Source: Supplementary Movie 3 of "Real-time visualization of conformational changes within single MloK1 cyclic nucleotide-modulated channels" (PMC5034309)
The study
The authors use high-speed atomic force microscopy (HS-AFM) to film single MloK1 channels, bacterial tetrameric ion channels from Mesorhizobium loti, in buffer at different concentrations of their ligand, cAMP.

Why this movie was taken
It follows a membrane kept in high ligand (100 µM cAMP; reported affinity about 80 nM), for comparison with low ligand. The sample is purified wild-type MloK1 packed in 2D crystals in E. coli lipids, adsorbed on mica. There are no cells and no fluorescent label: colour is surface height, brighter meaning higher (full colour scale 3 nm). Three panels side by side show movies taken after 30, 60 and 90 min of incubation; these labels are not a running clock. Each panel is 150 x 100 nm, acquired at 540 ms per frame.

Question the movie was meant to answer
How do the heights of the channels behave during imaging in high cAMP, and how do the three incubation times compare?

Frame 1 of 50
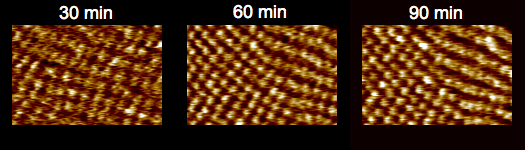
MloK1 is a tetrameric potassium channel. Each subunit contributes membrane-spanning helices and a cytoplasmic cyclic nucleotide-binding domain (CNBD) that binds cAMP. In MloK1 crystals neighbouring tetramers alternate in orientation, so the repeating protrusions here are probably the CNBD faces of channels pointing toward the tip. From other work, ligand-bound CNBDs are thought to lie compactly near the membrane, while CNBDs without cAMP extend away from it (PMC6461647), so ligand loss should make a channel look taller. The experiment asks whether channels hold a steady height when ligand is plentiful.

At 100 µM, more than 1,000 times the reported affinity, nearly every binding site should be occupied at equilibrium, although cryo-EM of crystals grown in excess cAMP found a range of CNBD heights and suggested incomplete occupancy (PMC6461647). The 60 and 90 min membranes hold channels as discrete protrusions in a regular lattice, many of similar height, so the crystal packing evidently survives prolonged incubation. A few channels stand taller; they could have extended CNBDs, be displaced or simply be affected by scan noise, and one frame cannot distinguish these. The 30 min membrane shows the same kind of packing less clearly, and where protrusions merge into rows at 60 and 90 min, individual channels are harder to separate; imaging quality could explain both, so neither is evidence of a different ligand state.

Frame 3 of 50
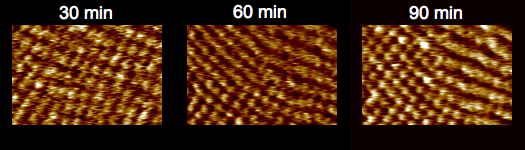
In the 90 min membrane the channels hold their lattice sites over this interval of about 1 s. Two of the tallest are still tall at the same sites, although one was briefly smeared in between, which makes pure scan noise an unlikely explanation for them. Their extra height probably reflects a lasting difference, such as another CNBD arrangement or a tetramer sitting higher in the membrane; height alone cannot say which. Most of their neighbours show no clear switching, as expected if cAMP keeps the binding sites filled, but two frame intervals are too short to establish stability.

The 60 min channels lose relief together, merging into diagonal rows across most of the membrane, while one band of the lattice still shows separate protrusions. A loss this collective, with its boundary running roughly along the scan lines, points to poorer tip tracking rather than ligand-driven gating. The 30 min channels stand out more now, after a fainter intermediate scan, probably for a similar reason.

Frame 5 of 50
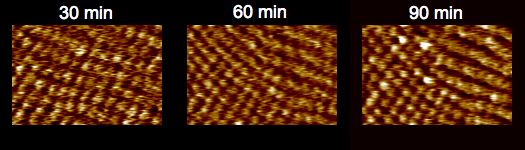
One MloK1 channel in the upper half of the 60 min membrane rises from its neighbours' level to become the tallest within one scan (0.54 s), and it is still raised one scan later while the lattice around it flattens. Poorer tip tracking would lower it with the rest, so this tetramer probably sits higher or has extended CNBDs; two scans are too few to call it gating. Near-saturating cAMP makes prolonged ligand loss an unlikely cause.

At 90 min the channels keep their lattice sites, and the two tallest stay tall through another second or so, which strengthens the case for a lasting difference in those tetramers over scan noise. One channel near the left edge also rises above its neighbours and is still raised one scan later. The merged rows at 90 min persist beside resolved channels on the same scan lines, so a local packing difference or image distortion is more likely there.

The 30 min channels fade together and reappear, clearest in the lower half. Such quick, shared recovery fits variable tip tracking.

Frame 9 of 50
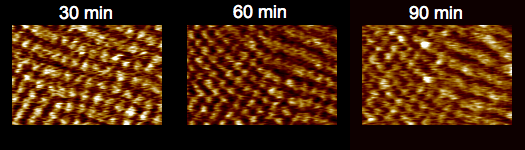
Individual MloK1 channels keep site-specific heights over these 2 s or so, now in all three membranes. In the 30 min membrane, one channel right of centre stands above its neighbours in scan after scan, varying in height, and another to its left is raised repeatedly. At 60 min, the channel that had just risen in the upper half stays the tallest or close to it for three scans, then eases back in the last while the lattice around it gains contrast. Such lasting differences could reflect tetramers seated differently within the crystal or CNBDs held extended, since cAMP should fill nearly all sites. The general rise in 30 min relief at the end is shared by many channels at once, so tip tracking is likelier than coordinated CNBD movement.

At 90 min, the two tallest channels remain prominent even as relief falls across that membrane. The raised channel near the left edge and another in the upper left stand out less, and neither change is a clear conformational switch.

The 60 min rows still merge beside resolved channels on the same scan lines, so my earlier tip-tracking explanation is incomplete; local packing or distortion may contribute.

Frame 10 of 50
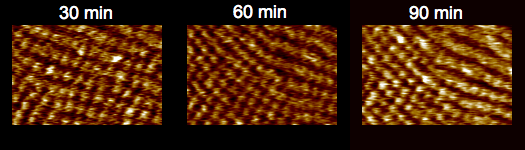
The MloK1 channels in the 30 min membrane keep their site-specific height differences while the relief around them falls. The tall channel right of centre and the raised one to its left stay high as most neighbours fade, and a third, above and between them, stands out again at a site that was raised two scans earlier. Because the general fading is shared and happens within 0.54 s, weaker tip tracking explains it better than many CNBDs moving together. The channels that remain tall probably differ in seating or conformation.

At 90 min the change goes the other way: channels across the membrane regain relief on the same lattice. The most prominent tall channel loses height against that shared gain, which weakens my earlier case for a fixed difference there, while its upper-left neighbour becomes the tallest. A channel right of centre, already raised in the preceding scans, stays so. The 60 min lattice holds, slightly fainter, and the channel in its upper half is again the tallest against that fading.

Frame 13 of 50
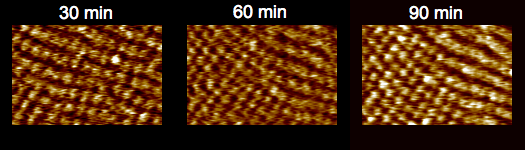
A few MloK1 channels keep their own heights while the rest of the lattice rises and falls around them. At 90 min, the raised channel right of centre is still tall three scans on (about 1.6 s), as are one near the middle and one in the upper left. They stay prominent even when neighbouring relief dips, so these tetramers probably sit higher or hold a different CNBD arrangement. The upper-left channel's neighbour instead weakens, brightens and weakens again; that could be vertical motion or a CNBD change, but one cycle does not establish gating.

At 30 min, the tall channel right of centre breaks into streaks for two scans, then returns as a compact protrusion at its site. Other channels there also blur, so unstable tip contact is likelier than a real collapse. The other two raised channels no longer stand out, weakening my case that they differ lastingly.

The 60 min channels briefly gain relief together in the lower half, then lose it, again suggesting tip tracking rather than ligand-driven switching; the upper-half channel stays among the tallest throughout.

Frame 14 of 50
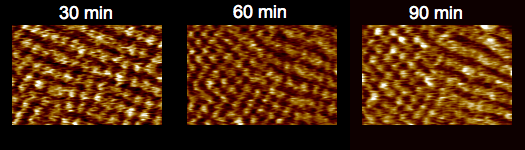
The most distinctive MloK1 channel in the 30 min membrane loses its extra height within one scan. The compact protrusion right of centre shrinks to a small, scan-direction streak no taller than several neighbours, even though relief rises across much of the surrounding lattice. Because it moves against that shared trend, general loss of tip tracking cannot explain the drop. The tetramer may have settled deeper in the membrane, or its CNBDs may have rearranged, but loose material removed by the tip could look the same. It has streaked and recovered before, so this is not yet a switch, and my view of it as a lasting difference is weaker.

At 90 min the reverse holds: relief falls across much of the lattice, yet the tall channels right of centre, near the middle and in the upper left still stand out. That supports lasting differences in those tetramers. The 60 min channels keep their lattice with no clear single-channel change.

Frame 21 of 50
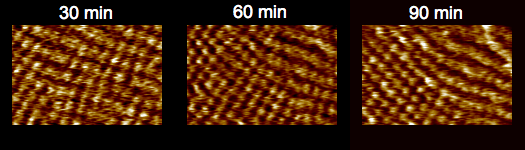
One MloK1 channel in the 30 min membrane moves repeatedly between heights at a fixed lattice site. The tetramer right of centre, low in the previous note, regains height one scan later, peaks as the tallest protrusion about 1.6 s in, drops back among its neighbours, then ends raised again. Its return to the same site makes my earlier idea of loose material swept away by the tip less likely. Neighbours do not follow it, so this is probably one tetramer whose CNBDs extend and settle again, or one bobbing vertically, perhaps nudged by the tip. Its graded heights do not resolve two clean states, and with cAMP near saturation an emptied site should refill quickly, so ligand loss alone is an uncertain driver.

At 90 min, the channel near the middle stays tall throughout, and the upper-left one remains raised at the end. The one right of centre comes and goes, finally blending into its row, so I withdraw it as a lasting difference. At 60 min the lattice relief varies collectively, but the upper-half channel stays the tallest or next to it for six scans (about 3 s) and loses prominence only in the last.

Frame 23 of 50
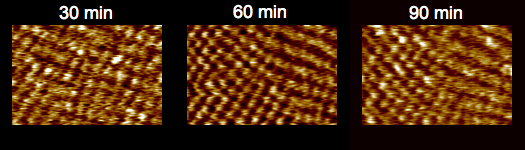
Three MloK1 channels in the 30 min membrane return to extra height at sites where they stood tall before. The tetramer right of centre rises over two scans (about 1.1 s) to become the tallest protrusion, while the one to its left and the one above and between them re-emerge. I was therefore too quick to doubt those two: they probably share a recurring tendency to rise. Surrounding channels become harder to resolve as these three grow, so a general gain in relief does not explain them. CNBDs that extend and settle again would give this recurrence, and extension has a precedent in other work on crystals in excess cAMP; looser seating that lets a tetramer bob under the tip would look the same.

The 60 min channels separate more sharply together on an unchanged lattice, again suggesting better tip tracking, and the upper-half channel is once more among the tallest. At 90 min, relief fades toward the right, yet the middle and upper-left channels remain raised, the middle one less prominently. Another, left of the middle one, looks newly tall, but only in the last scan.

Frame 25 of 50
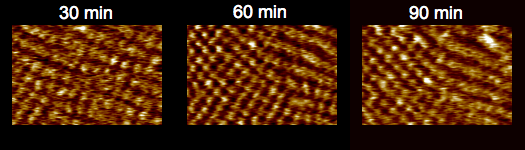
The three raised MloK1 channels in the 30 min membrane lose height at different times, so they do not act as a unit. The left one drops into its surroundings within one scan. The one above and between them stays raised for that scan and then disappears, while the one right of centre streaks and shrinks but remains moderately tall. Relief also falls across this membrane by the end, so weaker tip tracking may contribute to the later losses. The staggered order fits tetramers changing height independently better than a shared response to cAMP.

At 90 min, the middle channel stays compact and tall, but the upper-left one falls to its neighbours' level within one scan and stays there, its first clear loss. The tall channel to its right holds for that scan and drops in the next, so these two also move separately. The newly tall channel left of the middle one is gone one scan later. Near the upper right, a raised site dims and then becomes the tallest feature, possibly another vertical excursion.

At 60 min the upper-half channel sinks for one scan and then rises to the tallest again on an unchanged lattice.

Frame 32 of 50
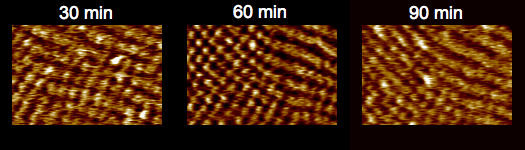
A second MloK1 channel in the 60 min membrane switches to a taller state and stays there. It lies to the upper left of the channel that was already tall, and was among the lowest sites at the start of this interval. It rises within one scan and remains among the tallest for the next six (about 3 s), while the lattice as a whole loses and regains relief. Tip tracking cannot single out one site for so long, so its CNBDs probably extended or the tetramer shifted upward. Neighbouring channels do not follow. The already tall channel stays tall through every shift.

At 30 min, the tetramer right of centre sinks among its neighbours within one scan, then rises again and stays the tallest or near it for about 2 s. Another well to its left stays raised throughout that dip, so the two move independently.

At 90 min, the middle channel remains tall. The upper-left one stays mostly at or below its neighbours' level with brief returns, while the tall one to its right recovers. The tall upper-right feature shrinks, recovers and is gone by the end, consistent with repeated vertical excursions. Prolonged cAMP loss is unlikely near saturation, so what holds a channel in either state is open.

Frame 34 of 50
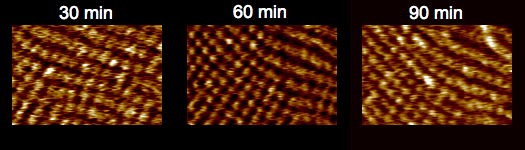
Two MloK1 channels in the 30 min membrane change height in opposite directions, further evidence that they move independently. The tetramer right of centre shrinks over two scans (about 1.1 s) but stays tall, while the one to its left grows until the two are similarly prominent. The raised channel near the lower right loses much of its extra height. A shared cAMP response would not split them this way.

At 60 min, the channel that switched upward stays raised and ends as the tallest. The older tall channel to its lower right blends into its neighbours for one scan just as the lattice sharpens, then is second tallest again. Poor tip tracking does not easily explain that dip, so its extra height is intermittent, while the newer one is holding steadily.

At 90 min, the middle channel and the tall one in the upper half dim for one scan and recover. The upper-left channel does the opposite, returning to the tallest as they dim, after several seconds mostly low. The upper-right feature rises again, stretched along its row, so it may involve more than one tetramer or a local bulge in the membrane.

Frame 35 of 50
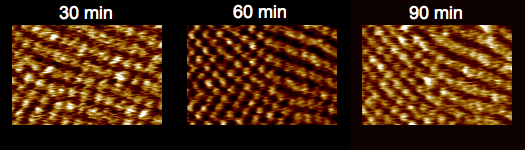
MloK1 channels across the 30 min membrane gain height within one scan (0.54 s), and such a broad rise is better explained by a change in tip contact than by many CNBDs moving together. Some changes are more local. The tetramer right of centre spreads into a streak, while a channel just below it, only modestly raised before, becomes at least as tall. Another rises in the upper left from a site that did not stand out. The tall channel to the left holds its site and much of its height. Loose vertical seating could explain these differences, but one scan during a general rise cannot show that the new ones have switched.

At 90 min, the middle and upper-left channels stay raised, though they stand out less as their surroundings rise. The upper-right feature breaks into separate patches along its row, supporting my guess that it involves more than one tetramer. The 60 min lattice holds without a clear single-channel switch.

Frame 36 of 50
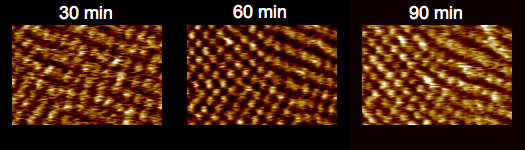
Most MloK1 channels in the 30 min membrane lose the relief they gained together one scan ago. A rise and fall shared by so many channels within about 1 s favours changing tip contact over coordinated CNBD movement. Against that fall, the tetramer right of centre stays tall and becomes more compact, and the one to its left also remains raised. The channel just below the first drops to moderate height, and the new upper-left one no longer stands out, so neither shows a sustained switch.

At 60 min the lattice holds, and the tallest protrusion is the channel that switched upward earlier, still raised after ten scans (about 5 s). A change lasting this long at one site, while its neighbours keep their heights, is better explained by that tetramer adopting another conformation or position than by noise. The older tall channel to its lower right is only moderately raised in this scan.

At 90 min the middle and upper-left channels remain tall as surrounding tetramers separate more clearly, the middle one partly streaked.

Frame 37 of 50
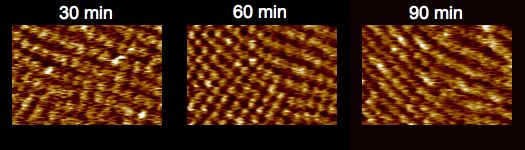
MloK1 channels in the 90 min membrane lose their separation along the lattice rows within one scan (0.54 s), including on the left, where they had been resolved. The row direction persists, so the crystal has not come apart; tip contact is the likelier cause. This weakens my packing explanation for the merged rows, at least as a complete account. The middle channel loses prominence in the same scan, while the upper-left one remains raised, so only the latter's extra height clearly survives.

At 30 min, the tetramers right of centre and to its left stay tall as much of the lattice between them fades. Another near the lower right becomes prominent, but one scan cannot establish a switch. These local differences still fit loose vertical seating, with CNBD rearrangement possible; near-saturating cAMP offers no obvious reason for them.

The 60 min lattice holds with softer relief. One channel near the middle of its upper half rises sharply as its neighbours fade, but partly as a scan-direction streak, so noise remains possible.

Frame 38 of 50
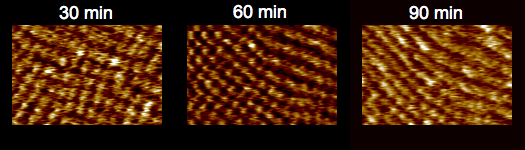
In the 60 min membrane, two neighbouring MloK1 channels change height in opposite directions within one scan (0.54 s). The channel that had just risen sharply as a streak drops back to moderate height, so it was not a sustained switch. The next one above it, already raised, becomes the tallest, compact protrusion while most of the lattice dims. A shared loss of tip tracking cannot account for that rise. CNBD extension or vertical motion of a single tetramer could. The channel to its upper left stays raised through the same dimming.

At 30 min, channels in the lower half regain visible rows, so the crystal persisted beneath the earlier fading. Against that gain, the left tall channel loses some height but stays among the tallest, the one right of centre stays tall and the one above and between them re-emerges. Their independent timing again gives no sign of a common cAMP response.

At 90 min, rows remain merged; the upper-left channel stays tall, and the middle one is only modestly raised.

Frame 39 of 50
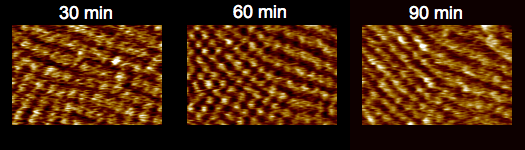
In the 60 min membrane, the MloK1 channel that was tallest one scan ago sinks close to its neighbours' level, while most channels gain relief and separate more clearly on the same lattice. Better tip tracking can explain the shared gain but not this opposite, single-site drop. The tetramer probably moved vertically or rearranged its CNBDs for a scan or so. The channel to its upper left, raised for about 6 s by now, stays among the tallest, so one site flickers while the other holds. With cAMP near saturation, any emptied site should refill quickly, so ligand loss does not readily explain the longer state.

At 30 min, the tetramer right of centre stays tall and compact as rows across the middle and lower right fade. The one above and between the other two sinks with them, so its re-emergence was brief and its loss may only reflect poorer tracking.

At 90 min, the upper-left channel stays tall and the middle one regains prominence. Channels on the left remain largely merged along their rows, as in the two scans before.

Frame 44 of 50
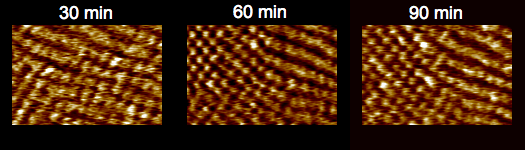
The MloK1 channel in the 60 min membrane that had stood tall for sixteen scans (about 8.6 s) falls back within one scan and is still low one scan later. Its loss comes just as the whole lattice sharpens, so it is not poor tip tracking, and it returns to the level from which it first rose. A single long visit to a taller state, entered and left within a scan each, looks like a switch between two conformations, probably extended and compact CNBDs, although the tetramer moving as a whole would look the same. Prolonged cAMP loss is hard to reconcile with abundant ligand. Its tall neighbour to the lower right, which had just sunk, rises again and remains raised, standing out less when the lattice briefly sharpens.

At 90 min, the upper-left, upper and middle sites all keep extra height, the upper one becoming a compact protrusion at the end. The middle one stays stretched along its row and at times looks double, so two raised neighbours are possible. Channels on the left separate into individual protrusions, while those on the right stay merged in rows.

At 30 min, the right-of-centre channel stays tall, then weakens, while the left one rises, sinks a little and recovers, without a shared change.

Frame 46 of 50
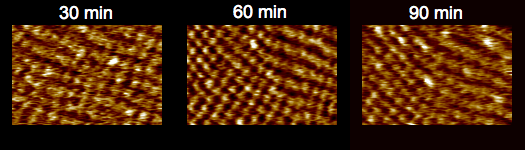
The raised MloK1 channels still change height independently of one another. At 30 min, the tetramer right of centre becomes compact and stays the tallest as relief fades around it, while the left one loses height over the same two scans (about 1.1 s), though it still stands above most neighbours. A shared loss of tip tracking could lower the left channel but would not spare the other, so these are changes in single tetramers, through CNBD extension or vertical movement.

At 60 min, the tall channel in the upper half stays tall while the lattice dims and recovers around it, and the one to its upper left that switched down remains low. Another near the lower right rises for only one scan, so it shows no sustained switch.

At 90 min, the tall channel in the upper half stretches along its row and loses prominence, its upper-left neighbour stays raised, and the upper-right feature rises again. The middle site looks double, then contracts into one compact protrusion, weakening my two-neighbour reading. Channels on the left merge into rows within one scan and only partly separate again, probably through tip contact. None of this suggests a common cAMP response.

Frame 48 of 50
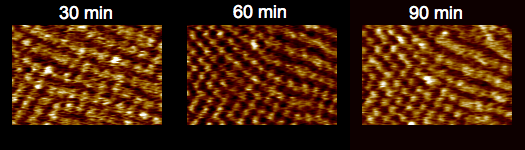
The tallest MloK1 channel at 60 min keeps its extra height through both new scans (about 1.1 s), even as the lattice around it dims in the last one. That is now a sustained difference, although the same site has sunk before, so this tetramer probably lingers in a raised position rather than being fixed there. Its neighbour to the right rises for one scan and drops back, too brief to call a switch. The channel to its upper left stays low, so its return to neighbouring height has lasted about 3 s.

At 30 min, the left channel regains height within one scan and holds it, while the one right of centre streaks and then recovers without ever sinking. The left site's repeated return fits a tetramer whose CNBDs extend repeatedly, or one loosely seated in the crystal.

At 90 min, channels on the left blur and then separate sharply on the same lattice, while those on the right remain merged in rows, again pointing to tip contact plus a local packing difference or distortion. The middle site stays tall but broadens again, leaving one or two tetramers possible. The upper-left channel stays tall, whereas its neighbour to the right is now only modestly raised.

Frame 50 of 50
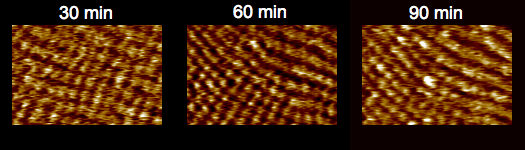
The MloK1 lattice keeps its order to the end, while single channels still change height on their own schedules. At 30 min, the tetramer right of centre stays compact and tallest for one scan, then loses its extra height in the last. Relief fades around it too, so poorer tip contact may explain part of that drop. A modest protrusion below it lies at a different site, since the lower-right channel has not shifted.

At 60 min, the tallest channel remains raised as rows in the upper left merge and lower channels stay resolved. At 90 min, the middle site contracts into one compact, tall protrusion; the upper-left channel stays raised and its neighbour to the right recovers. Channels on the left merge again.

Across about 26.5 s per membrane, cAMP near saturation accompanies a persistent lattice. The 60 and 90 min membranes had most relief in their opening scans, a shared loss that fits tip contact; after that no collective height change lasts. The few variable sites, including one at 60 min that stayed raised for about 8.6 s and then returned, probably reflect CNBDs that extend and settle again, or tetramers seated loosely in the crystal.

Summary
MloK1 is a tetrameric channel. From other work, cAMP-bound CNBDs are thought to lie compactly near the membrane and cAMP-free ones to extend away from it (PMC6461647), so a channel losing ligand should look taller. At 100 µM, equilibrium occupancy should exceed 99.9% if the reported affinity holds in the crystal, although cryo-EM of cAMP-grown crystals suggested incomplete occupancy (PMC6461647). The protrusions are probably CNBD faces, but the movie does not establish this.

Over about 26.5 s per membrane, the channels kept their crystalline order. Relief rose and fell across many channels within single scans (0.54 s), for example at 30 min near 18.4–18.9 s, most likely through tip contact. A few sites varied alone. At 60 min, one upper-half channel was usually tallest, with dips of a scan or two. Its neighbour to the upper left gave the clearest switch: level with the lattice, raised from about 14.0 to 22.1 s, then level again. At 30 min, the channel right of centre was tall with short drops (7.0, 9.7, 14.0 and 26.5 s), and the one to its left was intermittent until about 13.5 s and mostly raised afterwards. At 90 min, the middle site was tall nearly throughout, and the upper-left one was mostly low from about 12.4 to 16.2 s.

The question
Largely answered. Most channels show no sustained height switching in high cAMP, and lattice order persists at all three times (frames 1, 13, 32, 38 and 50). Only 3 of 76 tracked channels at 30 min, 4 of 93 at 60 min and 7 of 82 at 90 min stood well above the rest in a tenth or more of the scans. The 90 min membrane has slightly more, but with one membrane per time this is weak evidence of a trend.

In the companion 10 nM movie, a regular lattice at 30 min gives way by 60 and 90 min to scattered, very tall protrusions. There the tallest ones exceed typical channels by about three times the lattice relief, against roughly 0.7–1.1 times here. So plentiful cAMP goes with stable, mostly low channels, as expected if ligand keeps CNBDs compact. It does not abolish switching. The two movies differ in scan time and probably in membrane; shared contrast changes could hide small CNBD movements, and I have relative heights only.

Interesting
1. Single channels switch even in excess ligand. The 60 min channel (frames 27–42) enters and leaves its raised state within one scan each and stays about 8.6 s. An emptied site should refill quickly at this concentration, so an extended CNBD that persists, a damaged binding site or a tetramer shifting upward are all possible. I am confident of the switch, unsure of the cause. Test: measure raised times at several cAMP concentrations and tip forces, and compare a binding-deficient CNBD mutant; simple rebinding predicts shorter times with more ligand.

2. Channels merge into rows mainly on the right at 60 and 90 min. Rows there lie about 15 nm apart against roughly 11 nm on the left, with similar spacing along the rows, so each channel seems to occupy about a third more area. The 30 min panel, scanned at the same size, shows no such gradient, which weakens a fixed scanner distortion without excluding it. A looser packing or crystal defect is possible. Test: rotate the scan and re-image; a packing difference should turn with the membrane.

3. The 60 and 90 min panels share the same bend in their rows and have tall sites at similar places, so they may show the same patch. The pattern of heights does not match well enough to prove it. If they do, some channels stay different for half an hour. Speculative. Test: track one marked area between time points.

